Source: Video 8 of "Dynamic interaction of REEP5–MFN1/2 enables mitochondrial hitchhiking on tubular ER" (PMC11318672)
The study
The authors ask whether REEP5, a protein that shapes tubules of the endoplasmic reticulum (ER), and the mitofusins MFN1/2 on mitochondria act together, and what this means for mitochondria in cultured mammalian cells.

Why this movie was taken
To compare mitochondria in wild-type (WT) mouse embryonic fibroblasts (MEFs) with and without extra REEP5. Cells expressing mEmerald alone (control, left, labelled Vector) or mEmerald-REEP5 (right, labelled REEP5) were mixed so both could be imaged in the same session. The opening still shows the mEmerald signal in cyan, identifying each cell. The time-lapse then shows the ER marker HaloTag-KDEL (green) and mitochondria labelled with mito-RFP (red). Laser-scanning confocal, live cells, one frame every 9 s; the caption gives 4 min 30 s in total, but the printed clock reaches 288 s. Played at 7.5 frames/s. Scale bars 2 µm. A companion movie shows MEFs lacking MFN1 and MFN2.

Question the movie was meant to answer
How do mitochondria behave over time relative to the ER in each cell, and does this differ between the control and the REEP5-expressing cell?

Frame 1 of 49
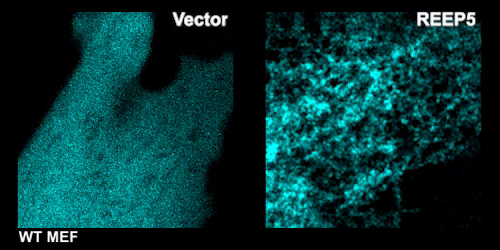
These fibroblasts hold two organelle networks that constantly touch. The ER spreads through the cytoplasm as sheets and tubules, and REEP5 helps make the tubules by inserting hairpins into the membrane and bending it. Mitochondria travel mainly along microtubules in mammalian cells, divide, and fuse their outer membranes through MFN1 and MFN2; in other work MFN2 has also been placed on the ER and implicated in contacts between the two organelles. Both mitofusins are present in these wild-type cells, so the experiment asks whether extra REEP5 alters how mitochondria move and arrange themselves along the ER.

For now, only the mEmerald tag is shown, and it tells the two cells apart. In the control cell, free mEmerald diffuses through the cytosol and fills the cell body and its extension almost evenly, as a soluble protein with no membrane anchor should. In the other cell, mEmerald-REEP5 is confined to a patchy meshwork with dark gaps, and thin strands reach the cell margin, which fits insertion into ER membrane. The denser patches are probably crowded or overlapping tubules, though locally concentrated REEP5 could look the same. Neither KDEL nor mitochondria are displayed yet, so this still cannot show ER overlap or mitochondrial behaviour.

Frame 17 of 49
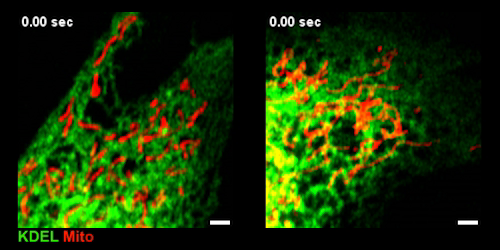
The two cells begin the time-lapse with differently arranged mitochondria, but this is the first time point, so no movement can be read yet. In the control cell, mitochondria are mostly short, separate rods spread through the ER meshwork, and a few extend into the narrow cell extension. In the REEP5 cell, mitochondria form longer, thinner, often looping strands that crowd around ER-poor gaps beside the densest ER, leaving the outer cytoplasm nearly empty of them. That could reflect more fusion, less division or closer tethering to ER; crossing strands can also look joined, and one cell of each kind cannot separate REEP5's effect from ordinary variation.

KDEL fades toward the REEP5 cell's periphery, where the opening still showed mEmerald-REEP5 reaching well outward. Narrow tubules hold little lumen for KDEL, so peripheral ER there is probably mainly tubular. The marker overlap near the dense ER suggests proximity, but confocal resolution cannot establish membrane contact.

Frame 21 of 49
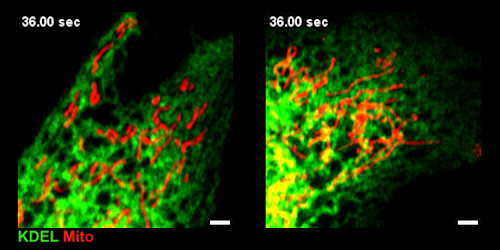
Mitochondria in both cells are being pulled and bent within 36 s, but the movement differs in form. In the control cell, short mitochondria mostly shift as separate units. One beside the large ER-poor gap bends over about 18-27 s and ends up nearer its neighbours, while those in the narrow extension largely keep their places, so motility is local and uneven.

In the REEP5 cell, the two uppermost strands straighten and lie nearly parallel, but most others do not yet point outward: the arch beside the ER-poor gap still curves across the front of the network, and the central cluster and the thin process toward the periphery persist. Microtubule motors pulling on strands anchored in that cluster could straighten them; ER tubules carrying or holding them is another possibility. A small isolated mitochondrion near the edge curls into a compact loop, so not every peripheral one is under tension.

The ER is also remodelling, with gaps opening and closing around the mitochondria in both cells. Extra REEP5 has clearly not frozen either organelle. Meetings and separations at 9 s spacing do not establish fusion or division.

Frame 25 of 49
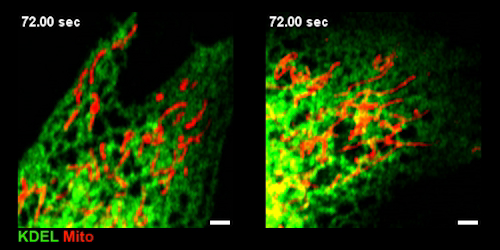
The REEP5 cell's mitochondria now begin to point outward. The arch beside the ER-poor gap opens between 54 and 72 s and an arm pushes out from its place by about 2 µm, while the uppermost strand's tip advances about 1.4 µm from 36 s. The central cluster stays put. Motors pulling free ends away from a locally held or interconnected centre would do this, though tangled strands would look similar.

Control mitochondria keep moving as individual units and change shape readily. At the tip of the narrow extension, one that was looped until 63 s is straight by 72 s, and rods farther back slide past each other, so this region is no longer as still as it was. The bulb-ended mitochondrion keeps a hooked tail on its tip side, while a separate short rod comes up from the cell body at 63 s and abuts the bulb at 72 s; docking or simple overlap would look alike. One end of a long mitochondrion in the cell body curls into a hook, probably because the tube buckles when a motor's pull stops or reverses.

ER tubules subdivide the control cell's large gap into smaller meshes, so mitochondria and ER rearrange on the same timescale; which drives which is unresolved.

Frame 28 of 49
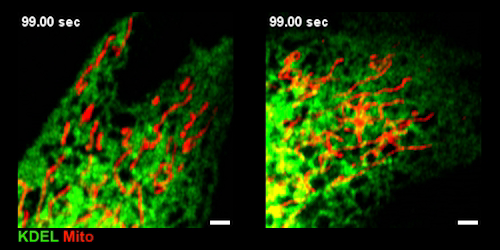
Control mitochondria are extending and meeting, so this cell no longer looks simply fragmented. Near the base of the narrow extension, the bulb-ended mitochondrion shows a hollow ring at 81-90 s and becomes a compact spindle by 99 s; the bulb was probably a curled end rather than a swelling. Deeper in the cell body, one mitochondrion's leading end reaches about 2 µm farther outward between 90 and 99 s, a rate compatible with microtubule motors, although a second mitochondrion joining its tip would look similar. Another curves around an ER-poor gap and meets a strand from the cell interior. Such contacts create opportunities for mitofusin-mediated fusion, but no mixing of contents has been shown.

In the REEP5 cell, the central hub persists while its radiating arms become more distinct, and one outer strand straightens and reaches farther outward. That strengthens the case for a stable hub with mobile ends. The cells therefore differ more clearly in mitochondrial arrangement than in whether mitochondria can move.

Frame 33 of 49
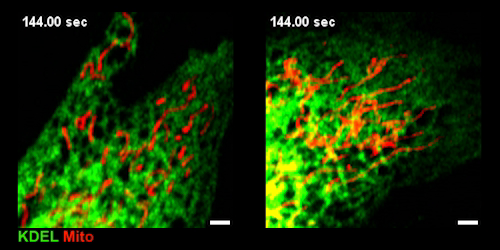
Control mitochondria meet and part within tens of seconds. Near the base of the narrow extension, the spindle reopens into a ring, supporting a curled end, and touches the neighbouring rod from about 108 to 135 s; by 144 s ring and rod are apart. That could be brief docking, short-lived fusion followed by division, or simple overlap, since no matrix exchange was measured. The curved mitochondrion around the ER-poor gap loses that arrangement by 108-117 s, so its contact with the interior strand did not become a stable link. In the extension, mitochondria first line up, then fold or bow as the ER at the tip opens around a gap, suggesting both respond to a local change in cell shape or cytoskeleton.

In the REEP5 cell, the hub persists, still crowded, while it sends out another arm: a thin strand appears between the two lower arms at about 108 s and is roughly 1.3 µm farther out by 144 s. The lowest arm gains about 1 µm and the upper peripheral loop sends a thin tail outward. Probably motors pull the free ends while entanglement, fusion or ER tethering holds the centre.

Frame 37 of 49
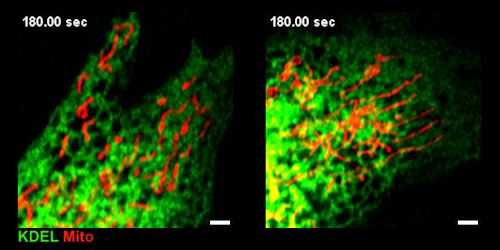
The REEP5 cell's mitochondria are being drawn into a more orderly fan while their centre stays held. Their outer arms become straighter and nearly parallel by 180 s, and one of the lower arms advances about 2 µm over the interval, mostly in an early and a late step. This fits intermittent motor pulling along aligned microtubules, which are not labelled. The main hub remains crowded, but the smaller cluster nearer the cell interior opens into loops by 162 s, so at least some apparent clumping is coiling or overlap rather than fusion.

Control mitochondria gain no comparable shared anchor. Deep in the cell body, a hooked mitochondrion arches to meet a rod at 153-162 s, but by 171 s it has straightened and they are apart. Nearer the extension, the curled ring persists throughout, so a bent shape can outlast an encounter. At the extension's tip, a mitochondrion draws back and folds into a hook as the surrounding ER gap narrows, again suggesting a shared local cause.

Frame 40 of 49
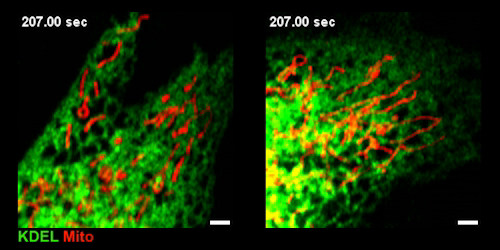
The REEP5 cell's network begins to loosen at its centre while its outer ends stay mobile. The crowded hub spreads into separable strands by 207 s, several continuing into the outer arms, so part of its density was overlap; the strands still share one region. Two neighbouring arms, parallel at 180 s, converge at their tips by 198 s and outline a closed loop at 207 s. Tip-to-tip fusion is possible, but docking or crossing would look the same, and no matrix mixing was measured.

Control mitochondria again line up and separate. In the extension, the folded tip mitochondrion unfolds outward to the cell's end, probably pulled by a motor, while two rods behind it meet at 198 s and are apart by 207 s. The curled ring near the base persists. Deeper, another mitochondrion's end curls around a small patch of ER, showing close association but not proven membrane contact.

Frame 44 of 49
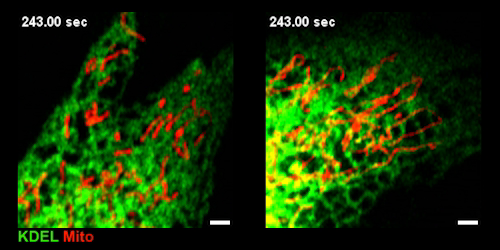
Mitochondrial ends keep meeting in both cells, but in the REEP5 cell the meetings occur between long arms. The loop closed at 207 s is still closed at 216 s, when one arm's end projects past the meeting point; the tips stand roughly 0.5-0.8 µm apart at 225-234 s and close again by 243 s, when a second pair of arms also converges at its tips. Reversible docking or crossing, or movement slightly out of focus, explains this more simply than lasting fusion. The central strands spread further, though still crowded. Around the arms, ER tubules resolve into larger polygonal meshes, and several arms run along or across them, so the two networks may share microtubule tracks.

In the control cell, the curled ring and neighbouring rod approach, touch around 225 s, separate slightly, then form a compact, branched cluster by 243 s as the ring's hole narrows and nearly fills. Fusion or stacking could look like this. In the extension, the tip mitochondrion folds back, meets the rod behind it at 225 s, and is apart from it by 234 s, so control encounters remain mostly brief.

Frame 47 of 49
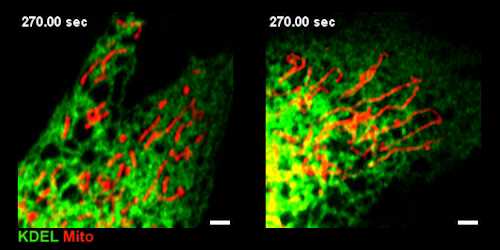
Mitochondria in the REEP5 cell partly gather again around their central junction while their outer arms keep docking and separating. The lower pair of arms parts at 252 s as one tip reaches farther outward, stays open at 261 s, then meets again by 270 s. The upper pair remains closed or nearly so throughout, so its link lasts longer, though fusion is still untested. The hub is most spread at 252 s and then draws back into a branching mass, still less dense than before 180 s, so its loosening was only partly reversed. The lowest long strand, thin at 243 s, shows a gap of about 1.5 µm at 252 s, is bridged by a faint thread at 261 s and is interrupted again at 270 s. A tube stretched thin or moving through the focal plane would flicker like this; division is possible but not shown.

In the control cell, the compact cluster begins to reopen its ring at 252 s and the hole is clear by 261 s, with the rod still alongside, which favours curling and stacking over merging into one solid body. In the extension, the tip mitochondrion folds into a hook while a compact one behind it unfolds into a rod. Elsewhere short rods line up end to end, probably along shared tracks, without building a comparable hub.

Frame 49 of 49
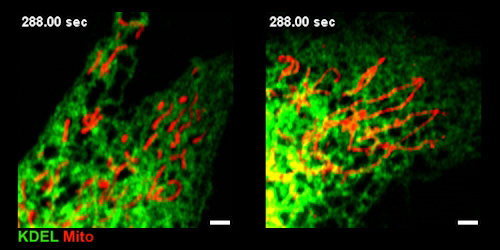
The REEP5 cell ends the recording with its mitochondria drawn outward. The share of its imaged outer mitochondria lying more than 4 µm outward from the hub is about 28%, against 8% at 0 s, while the cell margin advanced only about 1 µm. Such a shift fits arms being pulled along tracks; in COS-7 cells KIF5B extends thin mitochondrial tubules this way, mostly at ER contacts (PMC7478960), but neither motor nor contact is reported here. The hub becomes a compact star by 288 s and the upper pair of arms stays joined at the tips. The lower pair also still meets, now with one arm's end projecting about 1 µm past the junction, as docked or crossing tubules would. The lowest long strand is continuous again by 288 s, so its earlier gaps were more likely thinning or focus changes than division.

Control mitochondria still interact: several rods deep in the cell body converge into a branched group around a small ER gap, and a hooked one curls almost into a ring.

The cells therefore differ more in organisation and net outward reach than in how fast mitochondria rearrange. Greater connectivity or ER tethering could explain this, but fusion, contact and mitofusin dependence remain untested here; the companion cells lacking MFN1/2 address that dependence.

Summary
Mitochondria and ER share the cytoplasm of these fibroblasts as two networks that rearrange together. Mitochondria are probably pulled along microtubules, while ER tubules open and close meshes around them within tens of seconds. Control mitochondria stay mostly short and dispersed from 0 to 288 s. They bend, curl, line up and meet neighbours, but most encounters end within seconds to tens of seconds; near the base of the narrow extension, one curls into a ring whose hole nearly fills at 243 s and is clear again by 261 s.

In the REEP5 cell, longer strands share a crowded central region and are progressively drawn outward. Only the uppermost strands have straightened by 36 s; an arch then opens at 54-72 s, another arm emerges at 108-144 s, and the arms form a more parallel fan by 180 s. The share of outer mitochondria lying more than 4 µm outward from the hub rises from about 8% to 28%, far more than the roughly 1 µm advance of the cell margin would suggest. The hub starts to loosen around 207 s, is most spread at 252 s and partly gathers again by 270 s. Neighbouring arms meet at their tips: one pair closes at 207-216 s, parts at 225-234 s, closes by 243 s, parts at 252-261 s and meets again from 270 s.

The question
The movie answers this partly. Both cells have mobile mitochondria that move among remodelling ER, and in comparable regions their mitochondrial patterns change at similar rates, but organisation and net direction differ. Control mitochondria mostly act as short, separate units with no sustained shift toward the margin or the extension (frames 25, 33 and 44). REEP5-cell mitochondria form long arms that reach outward from a shared, changeable hub (frames 33, 44 and 49), and several run along or across ER meshes. The longer-strand arrangement already differs at frame 17, whereas the outward fan develops during the recording. In the companion movie of cells lacking MFN1/2, mitochondria are mostly short fragments with or without extra REEP5, and no such fan forms; because those cells also lack mitofusin-driven fusion, this cannot separate ER tethering from connectivity. This movie does not establish increased fusion, tighter ER tethering or coordinated motion, because matrix mixing, membrane contact and ER-mitochondrial tracks were not measured. One cell per condition also leaves ordinary cell-to-cell variation unresolved.

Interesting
1. Long arms in the REEP5 cell repeatedly meet at their tips (207-288 s), and at 216 and 288 s one end projects past the junction. Their ends may dock at shared ER or cytoskeletal sites, cross, or fuse briefly. I am confident of the apparent meetings, not of fusion. Matrix photoactivation with faster volume imaging and labelled microtubules would test this.

2. REEP5 reaches the periphery in frame 1, where KDEL is later faint and mitochondria are sparse. Narrow, lumen-poor tubules might predominate there, and mitochondria then advance toward this zone, so these tubules could guide them or simply share their microtubule tracks. I am fairly sure of the distribution, but the explanation is speculative. Super-resolution imaging with a general ER-membrane marker, plus REEP5 mutants unable to bend membrane or bind mitofusins, would help.

3. The curled control mitochondrion compacts and reopens, keeping a ring-like shape through much of the recording. Local tethering or cytoskeletal constraint could preserve the curvature; swelling seems less likely. I am moderately sure it is curled. Volume super-resolution imaging, a membrane-potential dye and acute actin or microtubule disruption could distinguish these.

